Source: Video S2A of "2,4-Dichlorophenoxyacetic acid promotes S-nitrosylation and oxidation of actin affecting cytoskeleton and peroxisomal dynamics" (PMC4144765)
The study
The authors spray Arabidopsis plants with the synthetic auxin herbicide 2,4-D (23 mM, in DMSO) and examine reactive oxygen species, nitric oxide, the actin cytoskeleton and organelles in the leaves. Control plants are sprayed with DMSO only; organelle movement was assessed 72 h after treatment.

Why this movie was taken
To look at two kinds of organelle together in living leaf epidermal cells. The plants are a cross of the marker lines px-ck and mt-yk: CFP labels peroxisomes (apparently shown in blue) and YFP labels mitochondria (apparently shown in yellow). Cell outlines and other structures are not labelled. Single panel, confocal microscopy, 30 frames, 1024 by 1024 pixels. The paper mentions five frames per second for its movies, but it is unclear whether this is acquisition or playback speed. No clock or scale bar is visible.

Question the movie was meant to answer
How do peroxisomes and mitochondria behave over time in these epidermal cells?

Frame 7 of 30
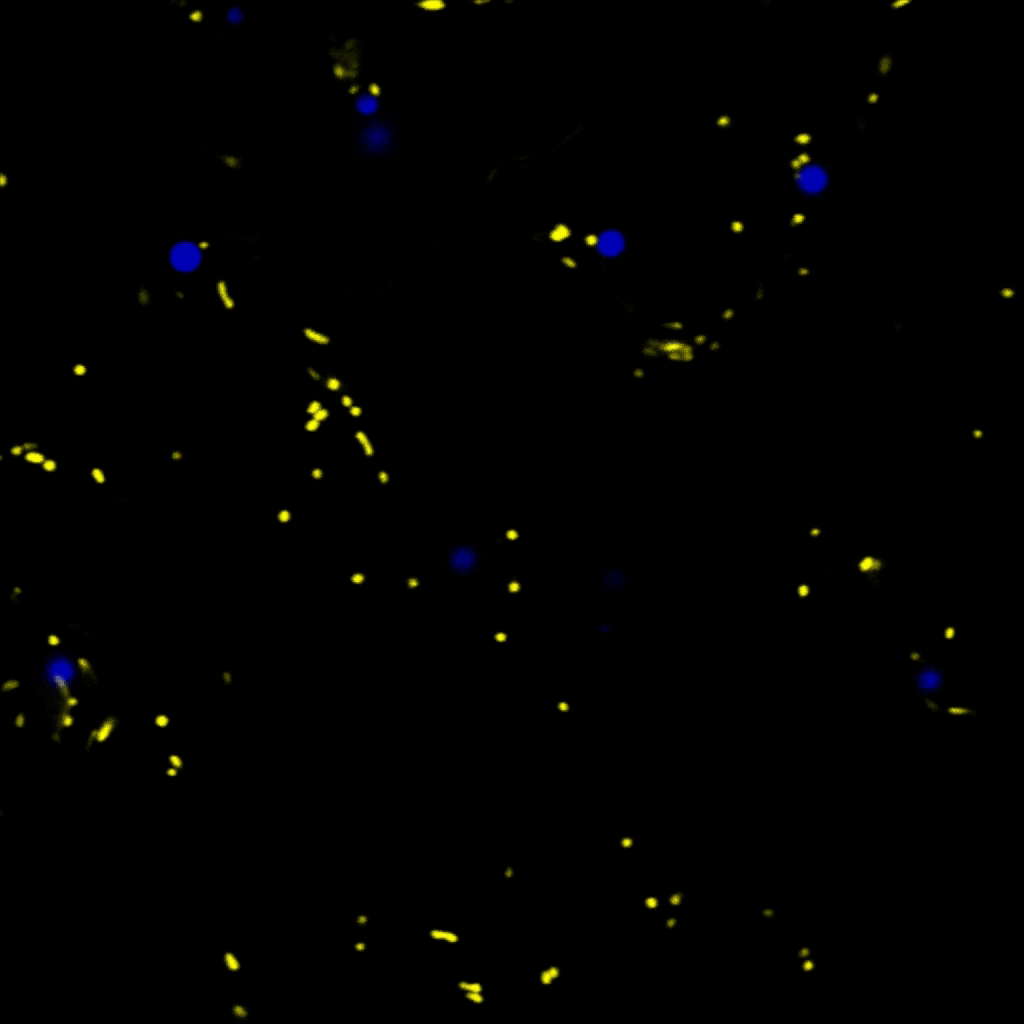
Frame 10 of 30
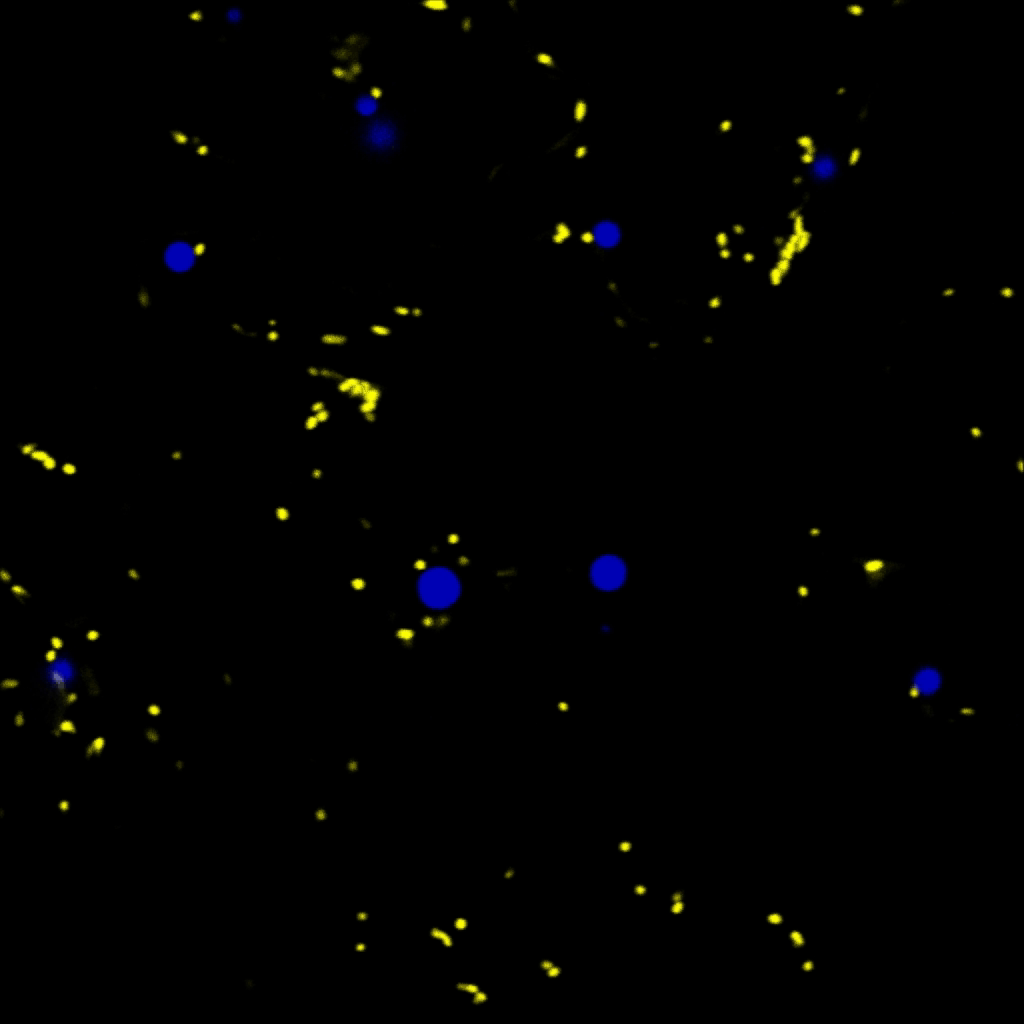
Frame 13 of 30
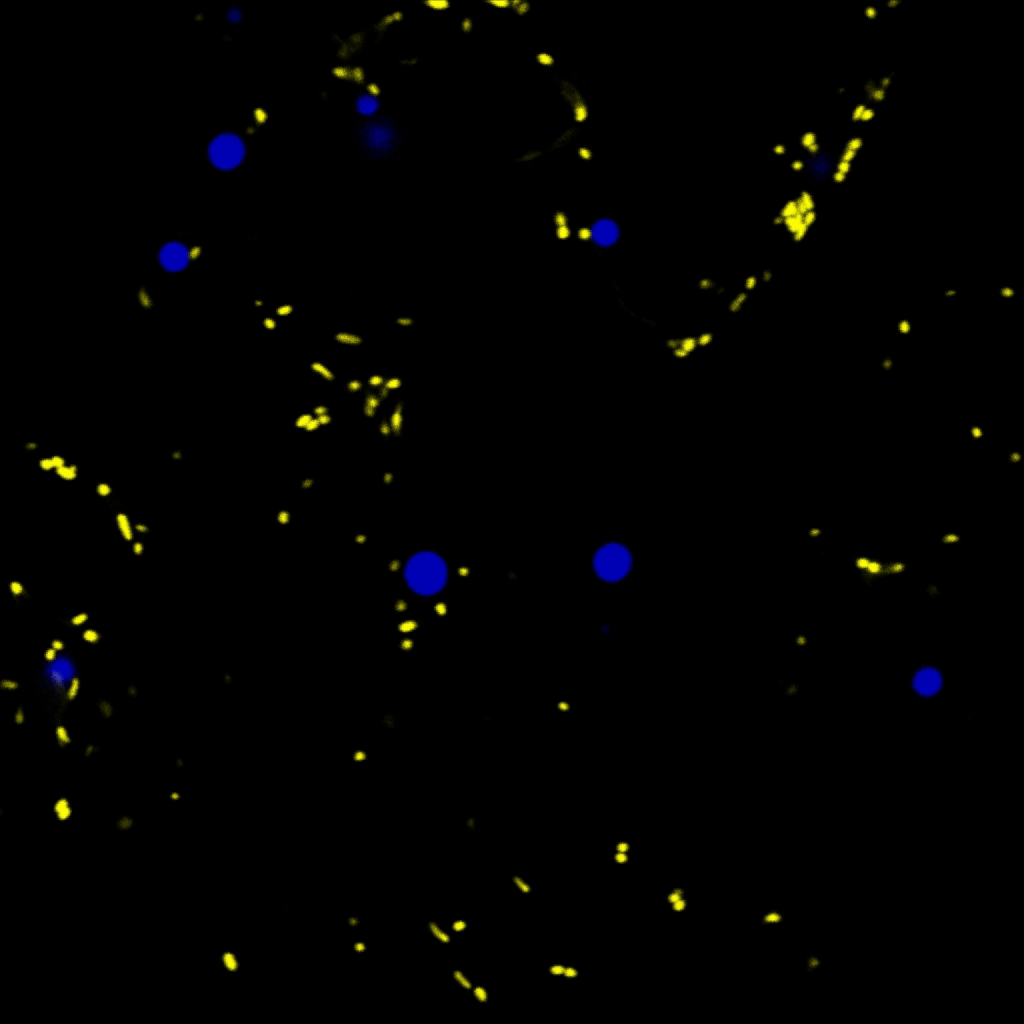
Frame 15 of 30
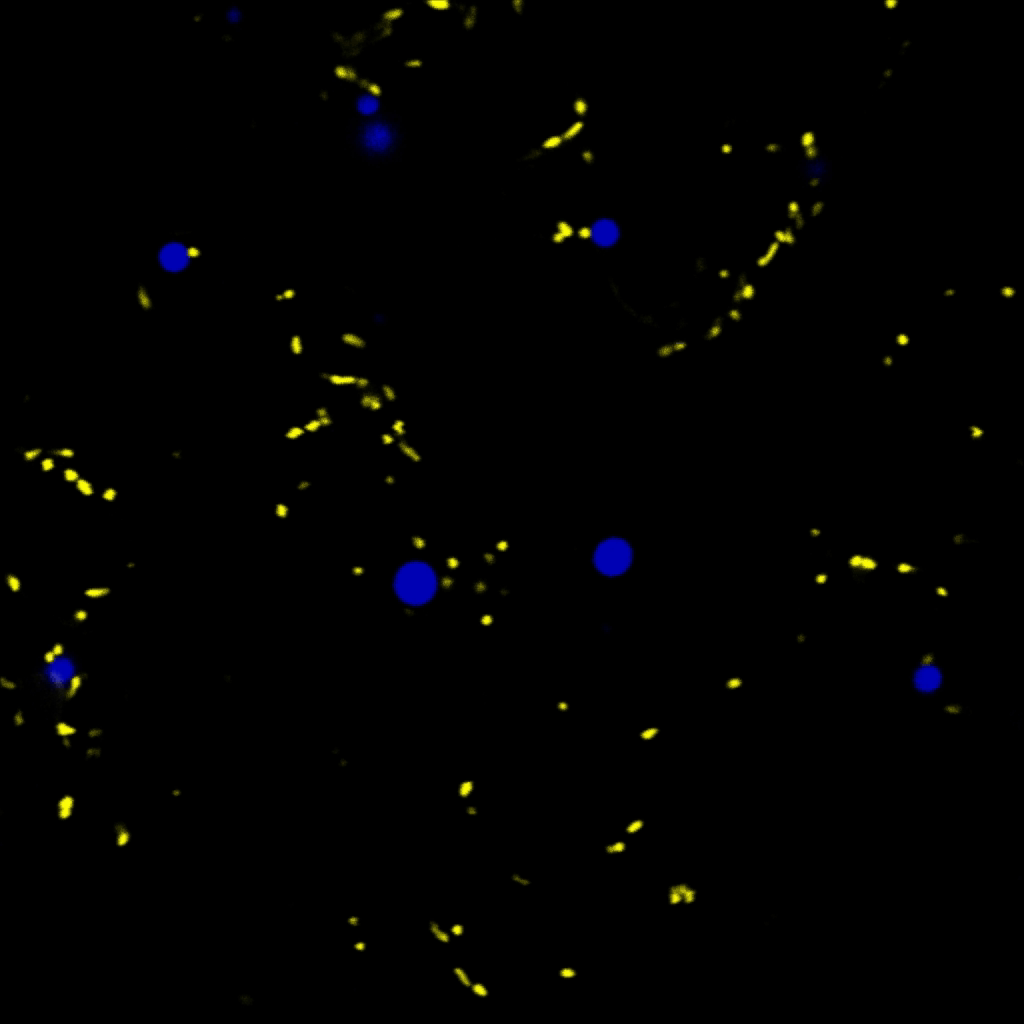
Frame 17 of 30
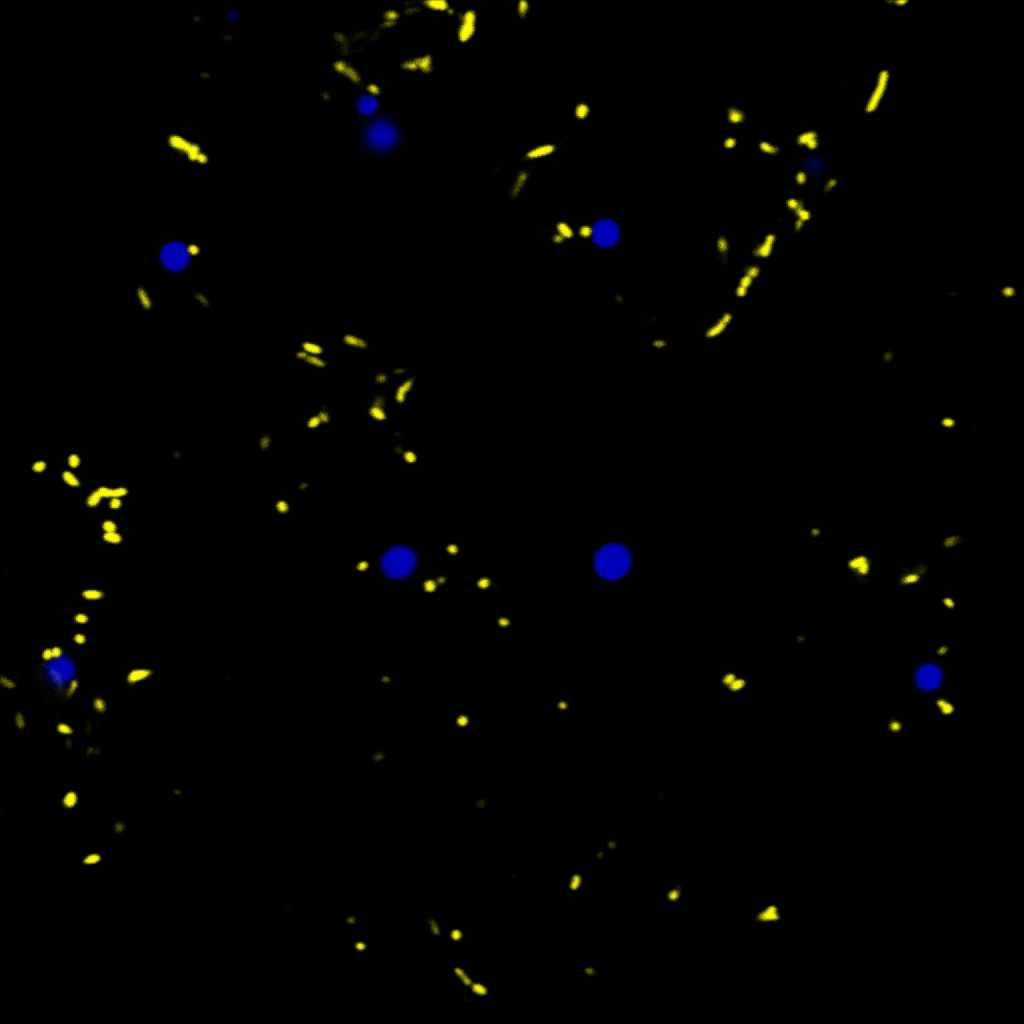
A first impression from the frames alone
The transport route seems to be rebuilt: a local cluster is replaced by a long lateral track feeding the arc. In frames 5-8 mitochondria of the left cluster line up on a diagonal running down into the cell, and in frames 9-16 they crowd locally. From about frame 18 they lie mostly sideways, and in frames 20-30 rods are strung from this region to the arc. The change persists for about ten frames, so it looks like a new or reoriented strand and not one passing batch. Cytoplasmic strands and actin bundles are known to remodel in epidermal cells. A strand moving into the focal plane would look similar.

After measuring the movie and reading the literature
Mitochondrial traffic spreads along a sideways route
In one place in one leaf movie, mitochondria that had crowded together spread to the right and then streamed along a sideways line to a busy arc, but other mitochondria had already used the right part of that line earlier and objects drifted in and out of focus, so this is most likely ordinary cytoplasmic streaming and not a newly built track.

First, what fails. The first reader offered a test: a rebuilt route would be refuted if mitochondria already used the lateral line in frames 1-15. In 8 of the first 9 frames at least one object lies within 12 px of the later curve (10 of 14 detections between x 440 and 602); the same curve moved 36 px either way catches none. So the right part of the line was already in use. The tests that would settle the rest, an actin marker and a z-stack, cannot be run here.

The observed change itself is real, as one event at one site. In the early frames mitochondria left of centre sit in a group, with a diagonal string in frames 5-8. The group is densest in frames 10-13. Then elongated mitochondria turn sideways: 22 of 24 within 25 degrees of horizontal in frames 20-30, against 1 of 12 in frames 1-4. The left part of the gap towards the arc is occupied in 10 of the last 12 frames, against 1 of 18 before, by several separate groups.

The right edge of the group moves back and forth until frame 17, then advances in every frame to frame 22 (x 406 to 600) and meets the arc. The lower diagonal string also slides right. This looks like movement within the plane and is what keeps a moving strand possible. It is strongest left of x 540, where only 3 early objects were found, all dim.

Focus is the other weakness. Objects that stay put in x,y fade or appear, in both colours and beside the site, and 7 of 10 early objects on the line are dim, against 1 of 20 late. General blur is not the cause, since edge gradients stay flat. Focus alone would not make a front advance, but it could hide or reveal parts of a strand.

The best account is streaming along a route that at least partly existed, through strands that shift (about 0.6); a strand entering focus (0.2) and true formation or reorientation (0.15) remain. Cell edge, actin and junction are inferred.

Repetition: 0 of 1 comparable movie, where mitochondria barely move (overlap 0.84 against 0.31), so absence there says little; two movies show peroxisomes only.

The source paper, in the passages read, reports only reduced motility, with still actin images. A review already says that streaming patterns evolve as strands move and branch, and transient ER strands form in untouched Arabidopsis epidermis. Nothing new in kind is left; interest is low.

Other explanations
1. A lateral strand or bundle really forms or reorients (first reader's reading), about 0.15, lowered. For: front advance, sliding string, changed orientation, downward shift. Against: its own refutation test (lateral path used in frames 1-15) came out against it in 8 of 9 early frames for the right part; one event; no strand marker.
2. A stable strand or rim enters the focal plane, about 0.2. For: static objects fade or appear without moving, including the group at (313,415) beside the site, 743-788 down to 86; 7 of 10 early objects on the line dim against 1 of 20 late. Against: focus alone does not predict a front advancing in x, nor use-empty-use over frames 1-9, 10-18, 19-30; edge gradients flat. Without a z-stack it cannot be excluded, and it may combine with the best explanation.
3. One passing batch, below 0.05. Against: 10 of 12 late frames occupied, separate groups in frames 19-22, 24-25, 27-30.
4. Stage drift, splice or display scaling, below 0.05. Against: static objects keep x,y, differences continuous. Black clipping could hide dim organelles in frames 10-18.

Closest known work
Nearest: PMC4590424 (opened by keyword), review of cytoplasmic streaming: circulation runs along the cell wall and transvacuolar strands, and patterns 'evolve as transvacuolar strands move and branch'. Same kind of event; a general statement, not mitochondria in Arabidopsis leaf epidermis, and patterns are said to be stable for minutes. Left as new: only one unmarked example, not a new kind of behaviour.
PMC2435237 (opened): transient diffuse ER strands sometimes form in untouched Arabidopsis cotyledon epidermal cells. ER marker, not mitochondria.
PMC3709099 (opened): actin in leaf pavement cells described as an unstable track that rearranges to define organelle transport; no mitochondrial route change in the passages read.
PMC3426786 (opened): actin bundles constantly remodel; mechanism only.
PMC3953408 (opened): mitochondria move along F-actin bundles in root hairs; no rerouting in the passages read.
PMC2504477 (opened): fast organelle streaming follows F-actin in cytoplasmic strands.
PMC13012880 (opened): peroxisome and mitochondrial motility in pavement and mesophyll cells; no route change in the passages read.

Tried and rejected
Phase correlation for drift was unusable in late frames because organelles move; static objects were used. One script stopped on an edge crop after two objects and was rerun. Tile test: the gap holds the top-ranked switch-on tile (448,320), but others switch on almost as strongly, so it is not evidence for a special event. In the offset control for the early objects, the curve moved 132 px up also catches many (13), because other structures lie there; only the near offsets are informative. A smooth front from frame 10, as my first draft implied by listing selected frames, is wrong: it goes back and forth until frame 17. A shift-based significance test was dropped (one main transition). Speed in micrometres was not attempted (no scale or clock). Not possible here: actin marker, z-stack, second control movie.

